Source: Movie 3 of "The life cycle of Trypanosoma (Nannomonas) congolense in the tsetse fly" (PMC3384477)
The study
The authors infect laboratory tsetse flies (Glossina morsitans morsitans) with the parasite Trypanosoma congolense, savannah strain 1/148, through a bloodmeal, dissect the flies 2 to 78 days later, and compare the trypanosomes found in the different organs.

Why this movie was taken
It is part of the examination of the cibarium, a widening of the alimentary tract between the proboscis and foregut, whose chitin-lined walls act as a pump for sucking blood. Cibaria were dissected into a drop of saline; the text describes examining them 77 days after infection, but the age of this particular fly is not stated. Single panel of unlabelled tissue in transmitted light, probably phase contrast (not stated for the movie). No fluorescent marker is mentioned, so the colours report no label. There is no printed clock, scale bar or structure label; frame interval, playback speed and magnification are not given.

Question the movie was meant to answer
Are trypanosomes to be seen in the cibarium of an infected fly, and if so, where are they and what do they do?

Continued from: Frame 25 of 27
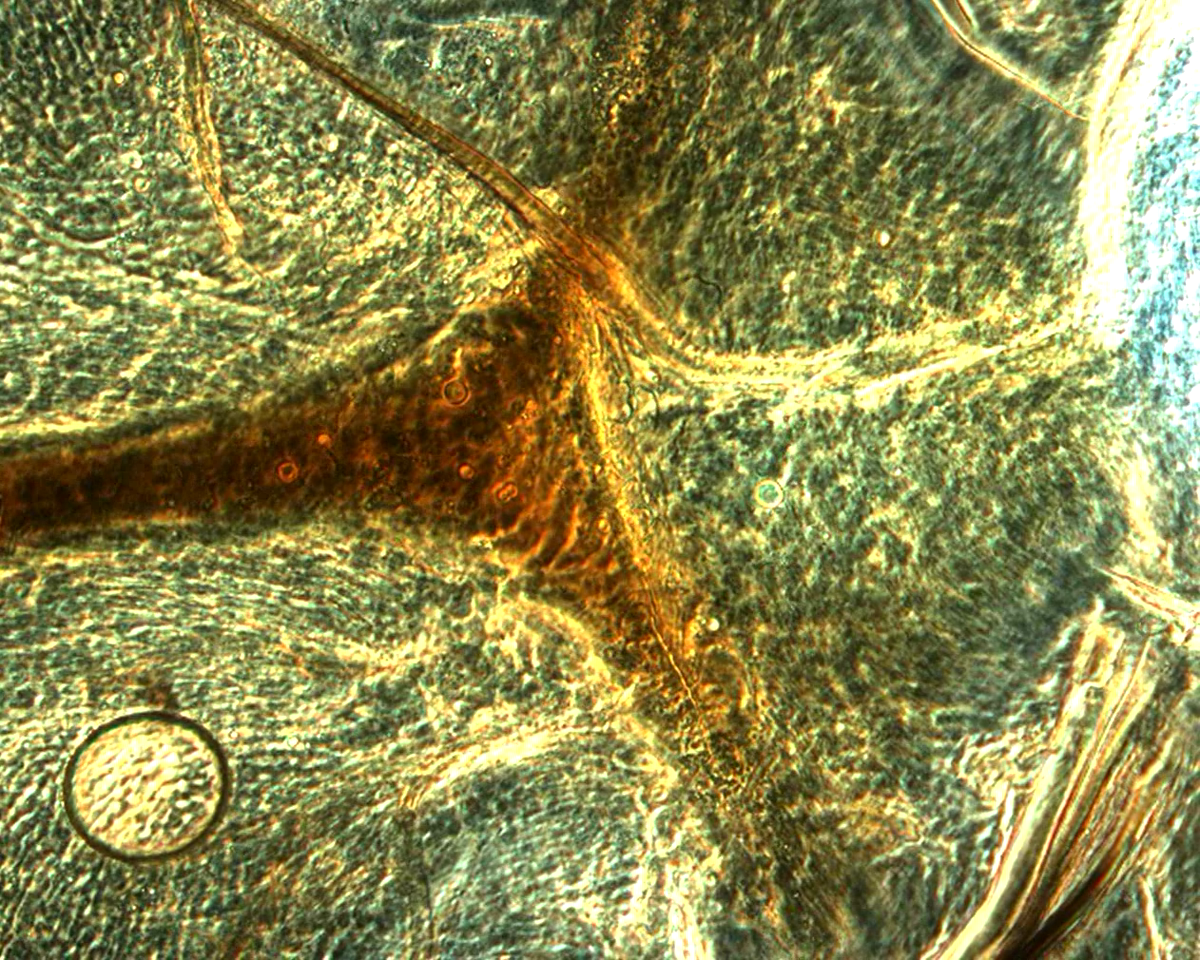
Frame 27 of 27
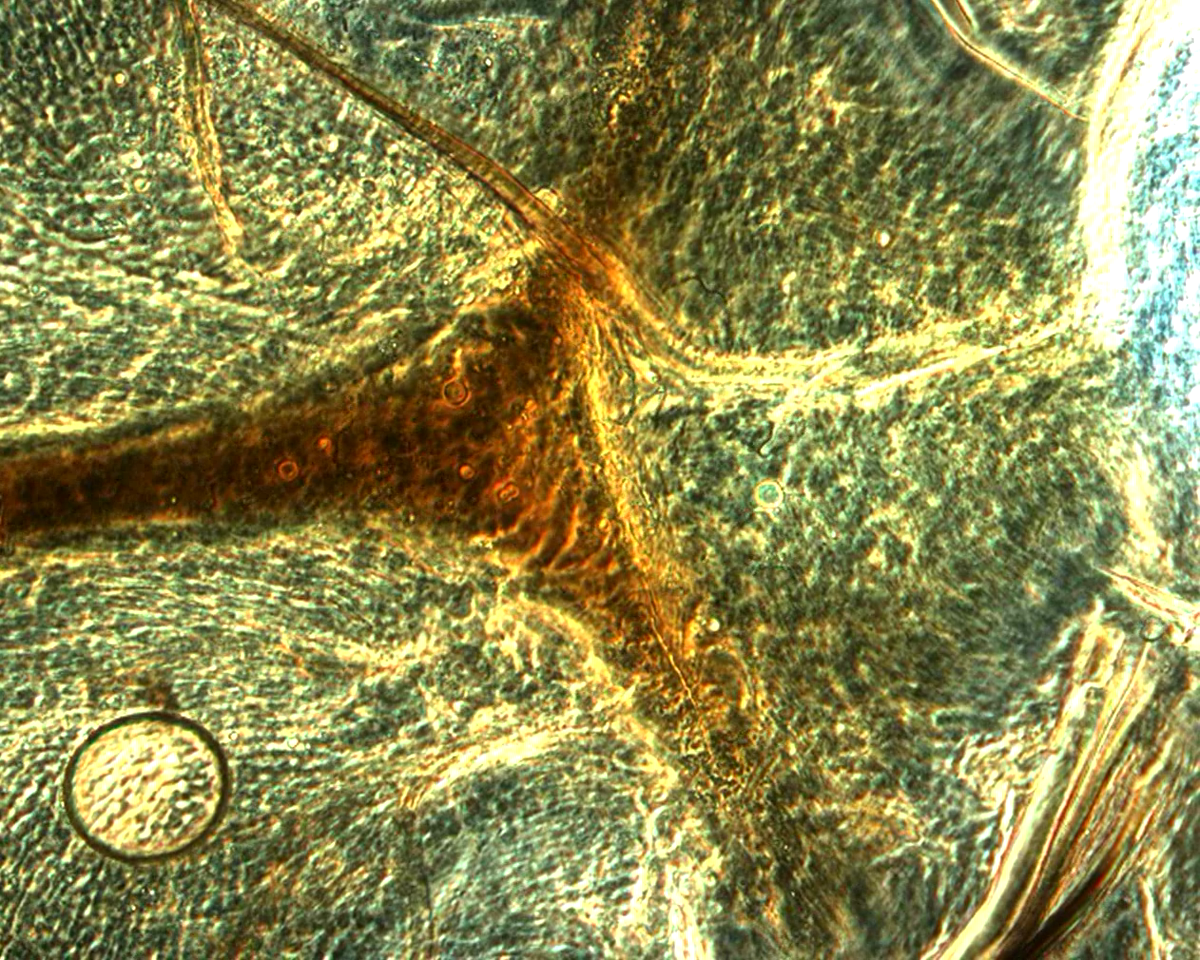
Trypanosomes are almost certainly still beating at several sites around the resting pump. In the pocket beyond the curved arm, the presumed cell unfolds from a compact S into a longer, shallow wave in nearly the same place. In the corner by the flared end, a broad arch narrows to a tight loop and then straightens, while its neighbour lies along the cuticle. Near the small round body beyond the flared end, a dark, sharply bent thread appears, probably a cell swinging into focus, since the body itself stays put. Over the stem, the thread still lies against the droplet-like body, which shifts only slightly further across the stem while the neighbouring ring holds still. That fits continued flagellar tugging, though the movement is small and the last frame is a little softer.

The movie therefore shows living, slender cells at many places at the cibarium from its first frames to its last, flexing locally rather than swimming through it. Staying in one area would fit attachment to chitin, which *T. congolense* shows in the cibarial pump in other work (PMC5957336), and the corner pair, with lower ends that held their place, is the best candidate here. No anchored flagellum is resolved. Cells lying outside the lumen, in torn tissue or the saline above it, also remain possible.

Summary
The tsetse cibarium draws in blood when dilator muscles pull on its wall, and the wall's recoil probably pushes blood toward the gut. The dissected pump stayed at rest from frame 1 to 27: the pigmented cuticle kept its outline, the coarse wavy ridges in the funnel never moved, and the presumed muscle did not shorten. Against this rigid background, slender cells, almost certainly living trypanosomes, flexed at many separate sites throughout. Between frames 1 and 16, single cells in the tissue beyond the curved arm could be followed as they changed from lines to U shapes, steps and multiple waves; other threads beat above and below the small round body. In the corner between the flared end and the arm, two cells beat side by side with their lower ends holding their place, most clearly in frames 9–17. A small focus shift around frames 15–17 hid some cells and revealed others. Between frames 22 and 25 a thread over the stem met a droplet-like body, which moved two to three of its own diameters toward it. Flagellar beating is the likely drive. Frame intervals are unknown, so no speeds can be given.

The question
Trypanosomes are to be seen at the cibarium: threads at seven or more sites re-bend from frame to frame while the cuticle beside them stays still. They lie in the corner by the flared end, along the flared margin, beyond the curved arm, around the small round body, at the tip of a thin tube and over the stem. They flex in place, and no long swimming path is seen. The corner pair behaves as cells held at one end would, so attachment there is plausible, but no contact is resolved. The movie does not show whether the cells lie inside the lumen. That matters, because in the related *T. simiae* 14 of 42 flies with midgut infections had trypanosomes in the region of the cibarium but only three had them within it (PMC10337175). Species and life-cycle stage cannot be read from these images; *T. congolense* follows from the experiment.

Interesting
First, two cells in the corner keep their lower ends in place while the rest of each cell sweeps. In other work *T. congolense* attaches to the cibarial wall through a flagellar plaque (PMC5957336); I think attachment is more likely than entanglement, with moderate confidence. Faster, higher-magnification imaging and electron microscopy of this corner would decide.

Second, the droplet-like body over the stem moves while neighbouring rings hold still. A beating flagellum may pull it, but overlap, local flow or a swollen cell with its own flagellum is possible; my confidence is low to moderate. Inert beads in infected and uninfected cibaria, imaged through depth, would test this.

Third, the moving cells are many but scattered, with no rosette visible on the chitin. They could be migrants, settled singles, or cells that dissection released into the surrounding tissue; this is a guess. Patches of jittering granules near the stem and in the tissue could be Brownian motion, so they should not be counted as parasites. Fluorescent parasites in intact heads, placed by confocal sections before and after feeding, would separate these explanations.

